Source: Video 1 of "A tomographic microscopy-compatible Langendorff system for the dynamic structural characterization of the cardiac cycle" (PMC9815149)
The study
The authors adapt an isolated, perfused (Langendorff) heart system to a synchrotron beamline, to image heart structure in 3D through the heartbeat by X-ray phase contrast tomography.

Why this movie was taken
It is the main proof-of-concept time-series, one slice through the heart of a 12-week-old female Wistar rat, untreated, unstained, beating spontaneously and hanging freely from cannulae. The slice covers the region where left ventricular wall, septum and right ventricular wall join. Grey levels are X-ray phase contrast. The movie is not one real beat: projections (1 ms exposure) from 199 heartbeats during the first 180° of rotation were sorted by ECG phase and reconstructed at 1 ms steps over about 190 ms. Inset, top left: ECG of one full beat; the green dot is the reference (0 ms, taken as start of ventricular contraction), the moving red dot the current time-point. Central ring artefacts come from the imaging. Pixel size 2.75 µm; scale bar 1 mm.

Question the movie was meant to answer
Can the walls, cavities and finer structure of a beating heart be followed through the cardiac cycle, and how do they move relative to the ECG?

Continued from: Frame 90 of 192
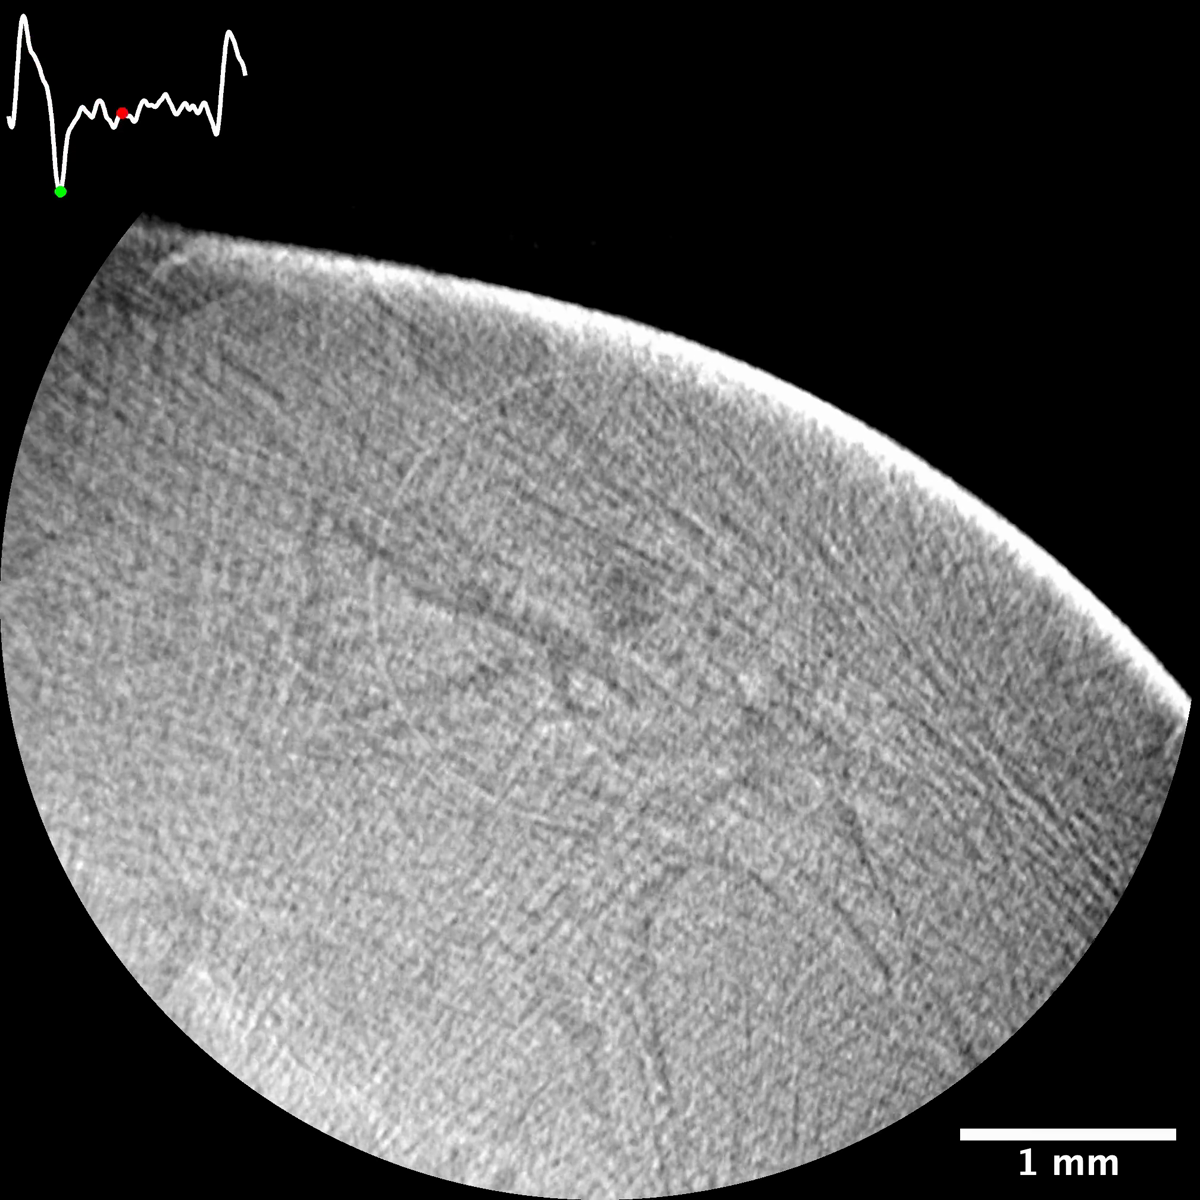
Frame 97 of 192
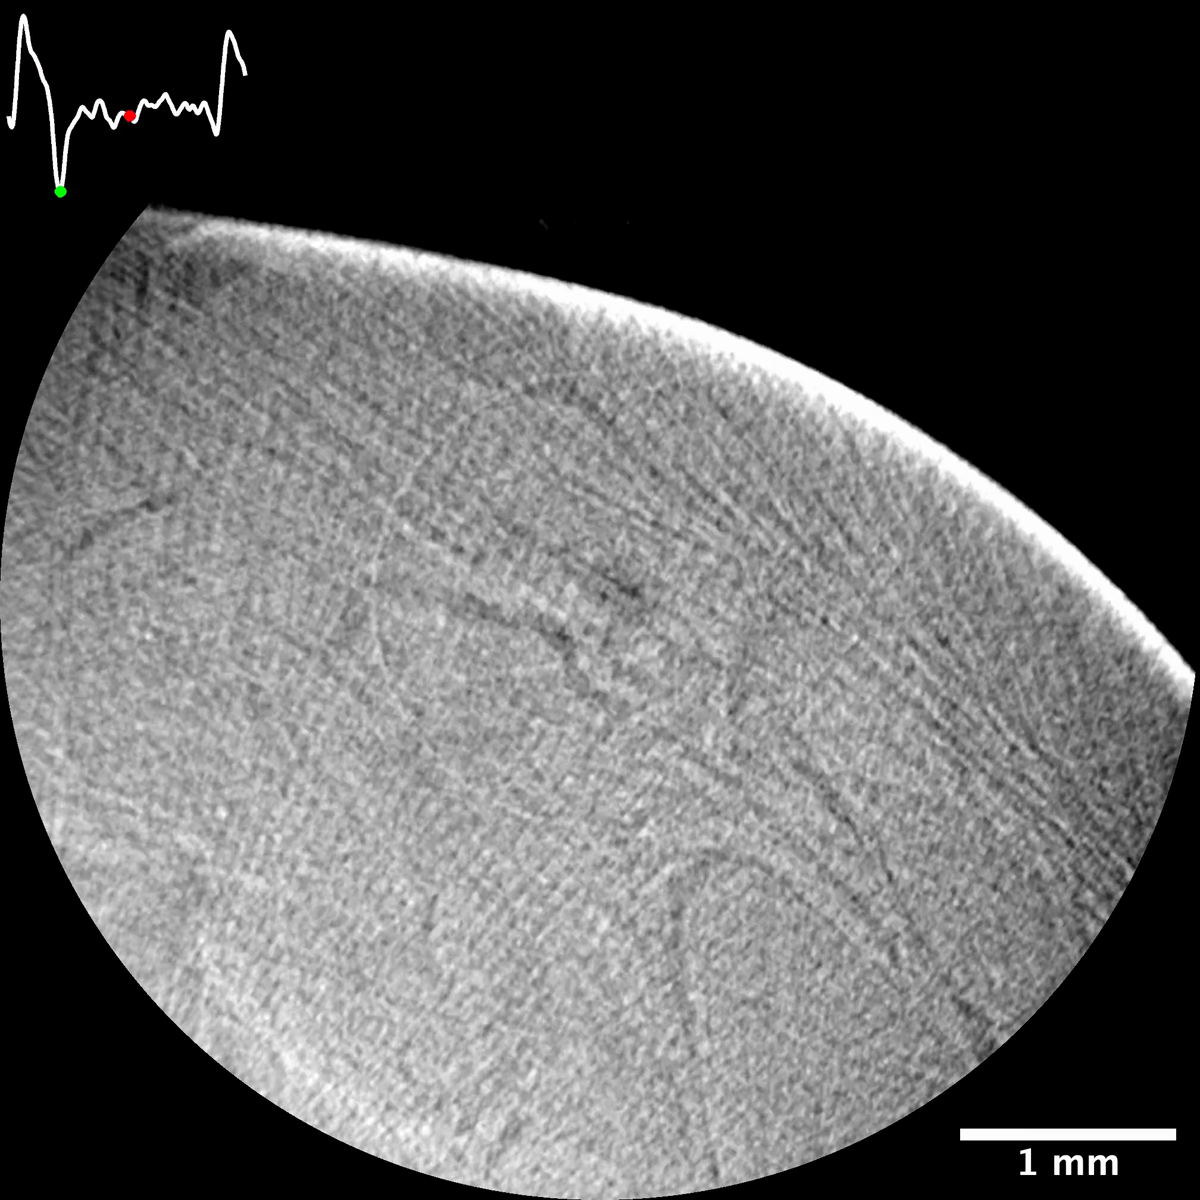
The ventricles keep expanding outward, with both sides moving at nearly the same pace. Over about 7 ms, on a flat stretch of ECG, the epicardium moves out by roughly 0.11 mm over the right ventricle and 0.09 mm over the left. Relaxation shared across the segment would fit, probably as calcium falls and cross-bridges detach, but the whole heart swinging or settling on its cannulae is not excluded.

The arched right ventricular bundle rises slightly, and its flank shifts about 0.1 mm away from the left ventricle. Tissue in the left wall and septum shifts the same way by a similar amount. This is the first clear reversal of the earlier drift and may be the start of untwisting, although a motion shared by every layer could equally be the heart swinging back.

Subepicardial cleavage planes become more numerous and evenly spaced while the wall still moves, so motion blur alone does not explain their earlier fading. A deep slit sharpens, then partly fades, while a new oblique line emerges in the left ventricular wall; either may be a vessel or cleavage plane crossing the slice.

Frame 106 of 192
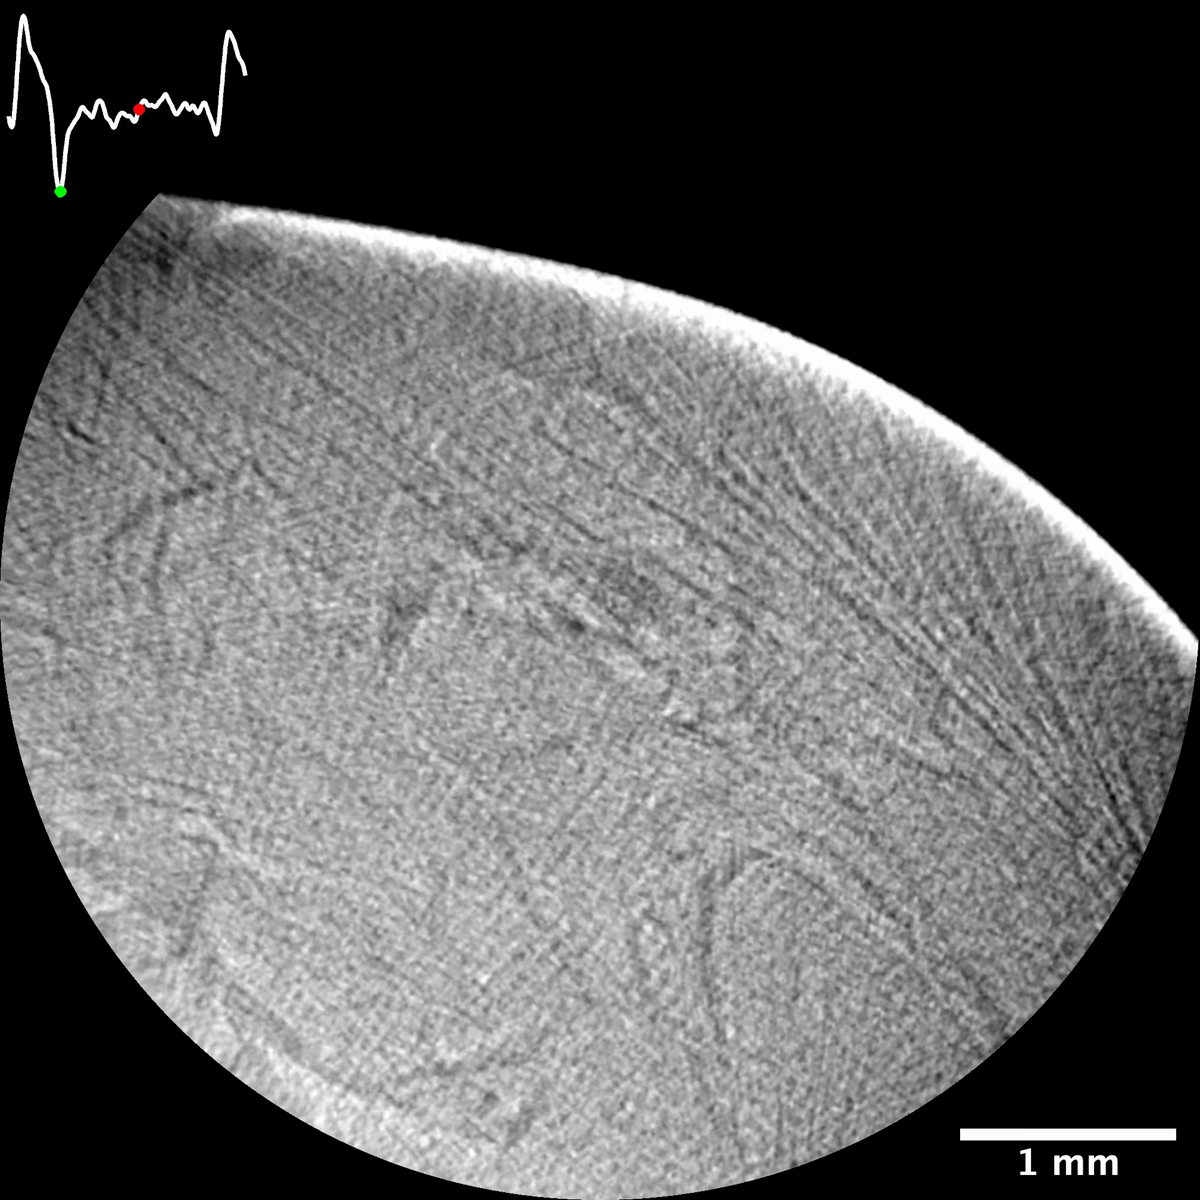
The ventricles go on relaxing, and the segment now turns back as well as expanding outward. Roughly 75 ms after the reference, on a low-amplitude stretch of ECG, the right ventricular epicardium moves out by about 0.12 mm, against about 0.08 mm over the left, so the left side is beginning to slow first. The arched right ventricular bundle shifts about 0.1 mm away from the left ventricle while hardly rising, and the oblique left ventricular line moves the same way by up to 0.2 mm. Sideways motion shared by both walls and the septum may be untwisting, probably as cross-bridges detach and elastic recoil is released, although swinging of the hanging heart would look similar.

Beneath the right ventricular epicardium, cleavage planes lengthen into a dense fan, with steeper lines joining near the far edge. Sheetlets may be reorienting during relaxation, or a new plane may be entering the slice. Deep contours and a dark patch also emerge along the left ventricular side, possibly trabecular folds, vessels or clefts reopening, but cavity enlargement is not yet demonstrated.

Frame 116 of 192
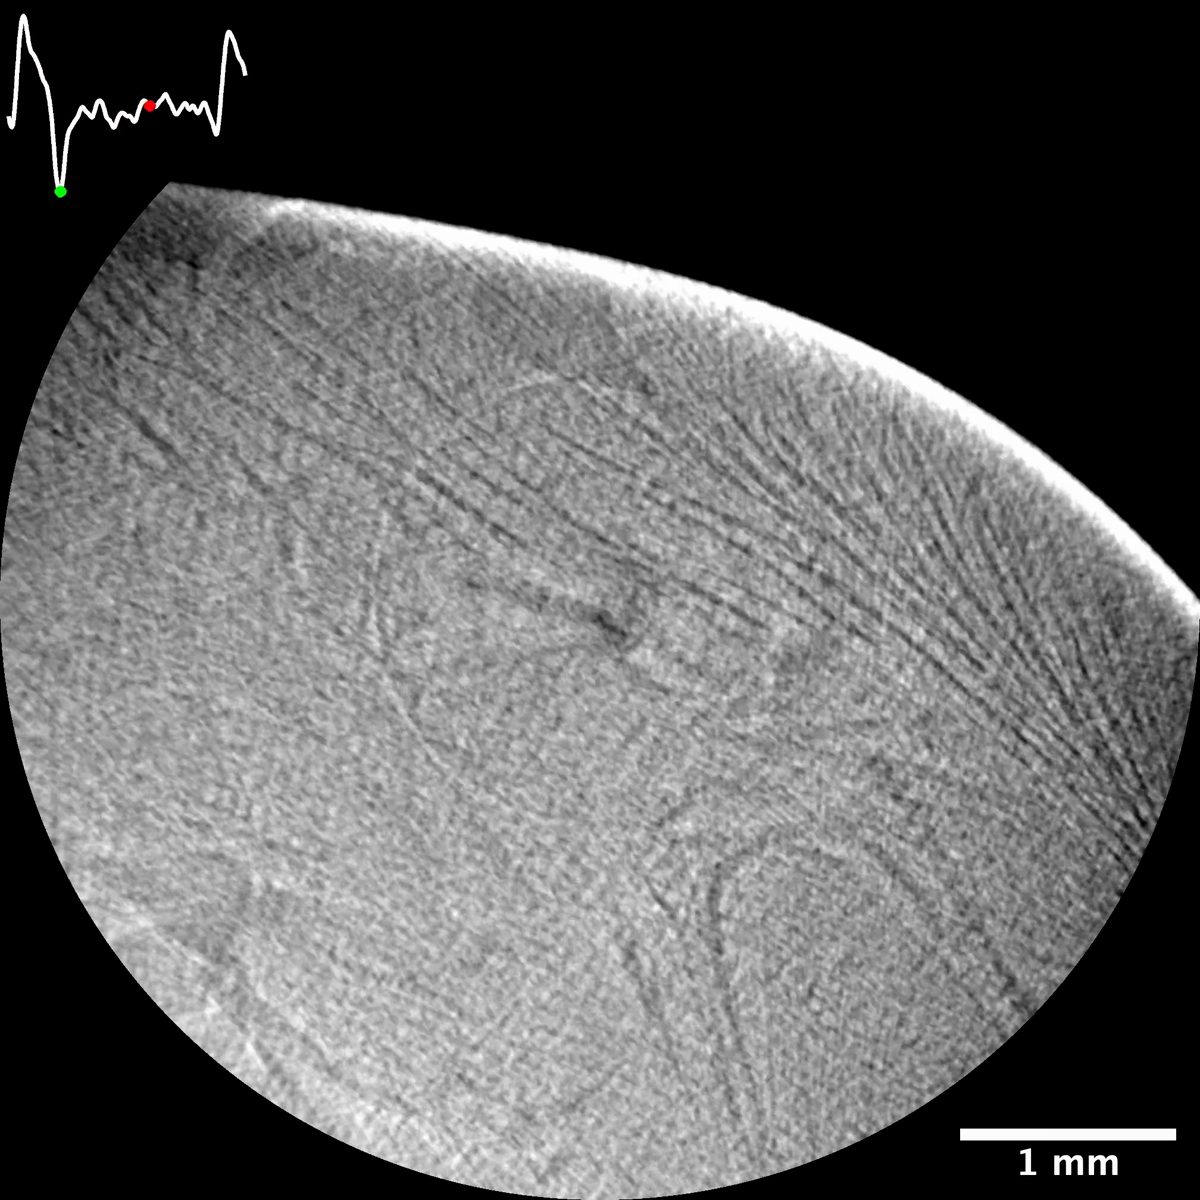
The ventricles continue to relax, still unwinding or swinging back as they expand. Roughly 85 ms after the reference, the right ventricular epicardium moves out by another 0.1 mm or so, and the left side by about half that, slowing. A bright stretch of the left epicardial rim shifts up to 0.2 mm away from the left ventricle, which fits continued untwisting, though the hanging heart could also be swinging.

The arched right ventricular bundle broadens: its septal flank barely moves, while its outer flank shifts by perhaps 0.2 mm. Branching clefts beside it become distinct, so the right ventricular cavity may be reopening, but a cut through a wider level would look alike.

Of the deep left-sided features, the fine contours fade, while the dark patch persists and shifts the same way as the rest of the wall. It may be a trabecular recess of the left cavity, but it does not enlarge, so reopening is not shown. Cleavage planes lengthen and curve toward the right ventricular epicardium, with long parallel lines extending into the left wall. Sheetlets may be reorienting as myocytes lengthen, or deeper organisation may be entering the slice.

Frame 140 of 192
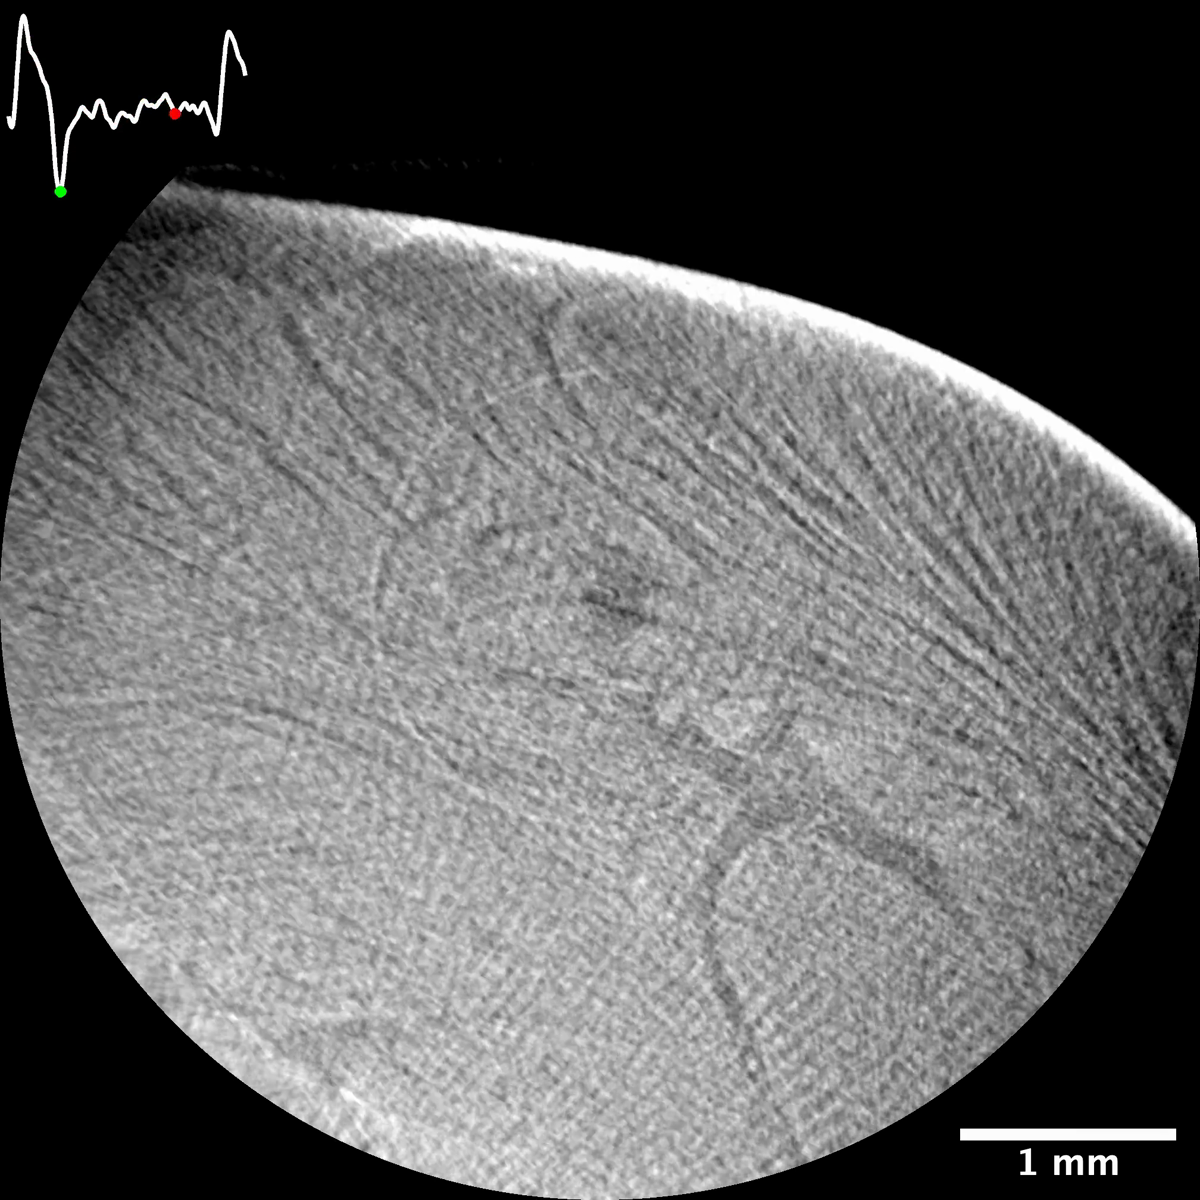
Outward motion stalls over the left ventricle while the right ventricle still creeps outward. From about 90 ms after the reference to the end of this interval, near 109 ms, the left epicardium is almost motionless, a mid-diastolic rest after the first wave of relaxation. The right ventricular surface moves out by about 0.15 to 0.2 mm near the slice edge, fastest early, then slows to a few micrometres per millisecond. The bright stretch of left rim slides another half millimetre or so away from the left ventricle, so tangential motion continues, from untwisting or swinging.

Late in the interval, the thin clefts around the arched right ventricular bundle broaden into a dark forked band, about 0.1 to 0.2 mm wide. Its septal flank hardly moves while the free wall recedes, which fits cavity reopening, probably as myocytes lengthen and the walls recoil apart. However, a longitudinal view of the same series shows tissue sliding along the heart's axis by roughly 0.3 mm as the fork appears, so a wider level entering the plane is at least as likely.

The left cavity shows no matching reopening. New curved lines beneath its epicardium, perhaps vessels, and long flatter planes in the deep wall appear together, again favouring through-plane motion over sheetlets reorienting.

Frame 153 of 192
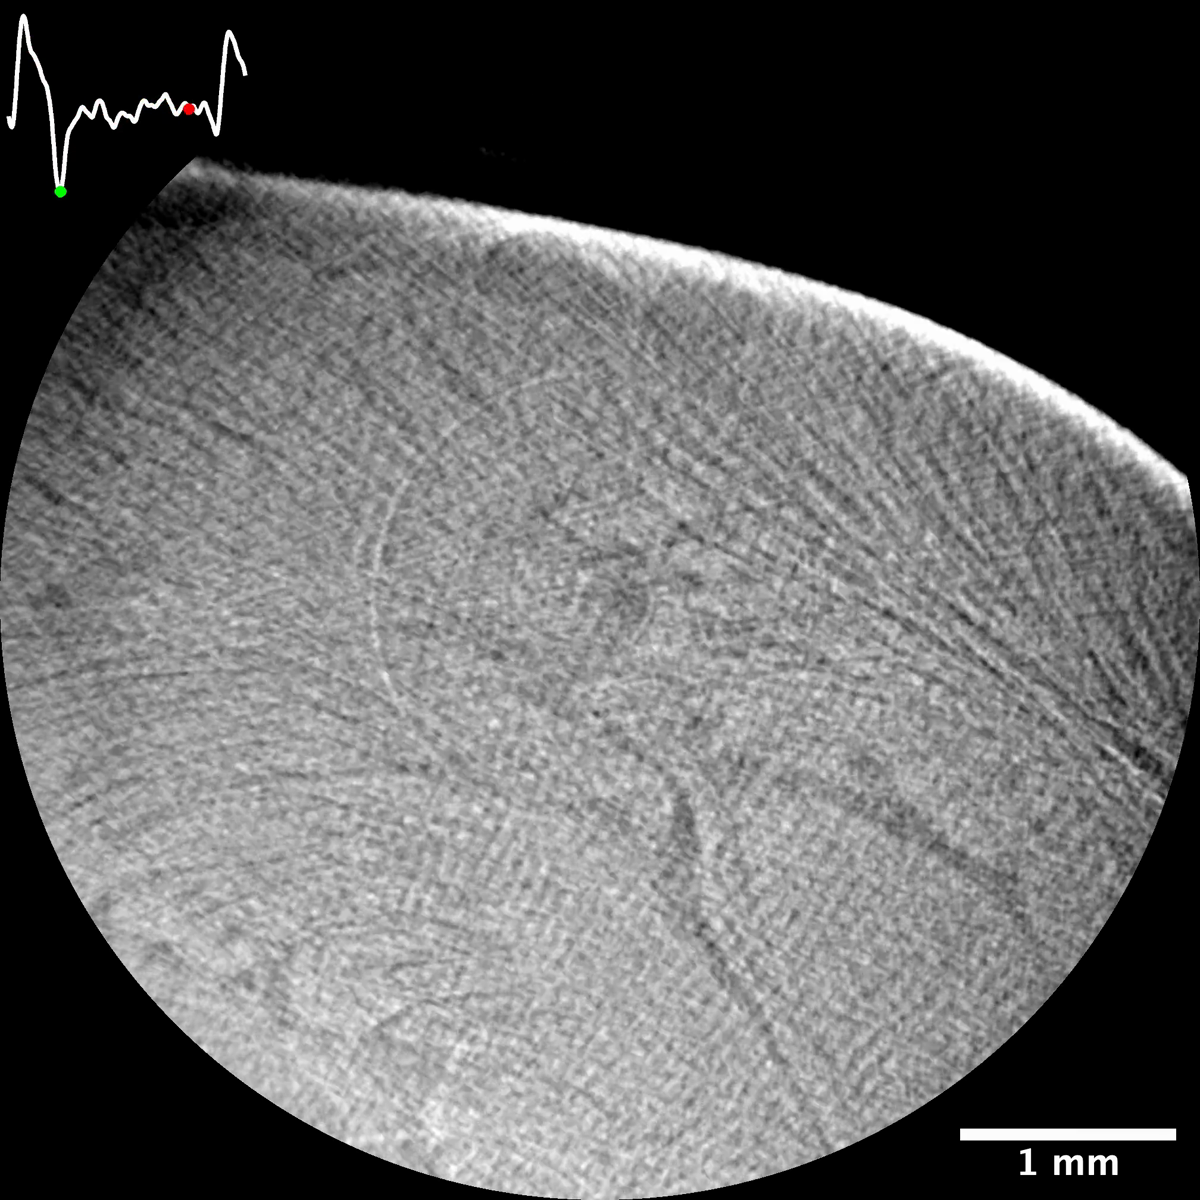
Relaxation restarts and now involves both ventricles together. From about 112 ms after the reference, before the next ECG deflection, the epicardium leaves its rest and accelerates outward to about 15 µm per ms everywhere, reaching about 0.12 mm over the right ventricle and 0.10 mm over the left. Lengthening myocytes and elastic recoil probably contribute, but a surface that stops and then restarts on both sides at once also suggests refilling or movement of the whole heart.

The arched right ventricular bundle broadens by roughly 0.3 mm between its bordering clefts. Its septal cleft first thickens and shifts toward the left ventricle near the crest, while the free-wall cleft moves away. The surrounding muscle slides away from the left ventricle, so swinging of a rigid heart cannot explain all of this; regional recoil or oblique through-plane motion could. The clefts then fade around the crest, so this is not simple, progressive cavity opening.

Faint folded contours appear along the left cavity, the first return of trabeculae to the slice in this phase. Curved, possibly vascular lines beneath the left epicardium disappear and the cleavage-plane fan weakens, again suggesting that different tissue has entered the slice.

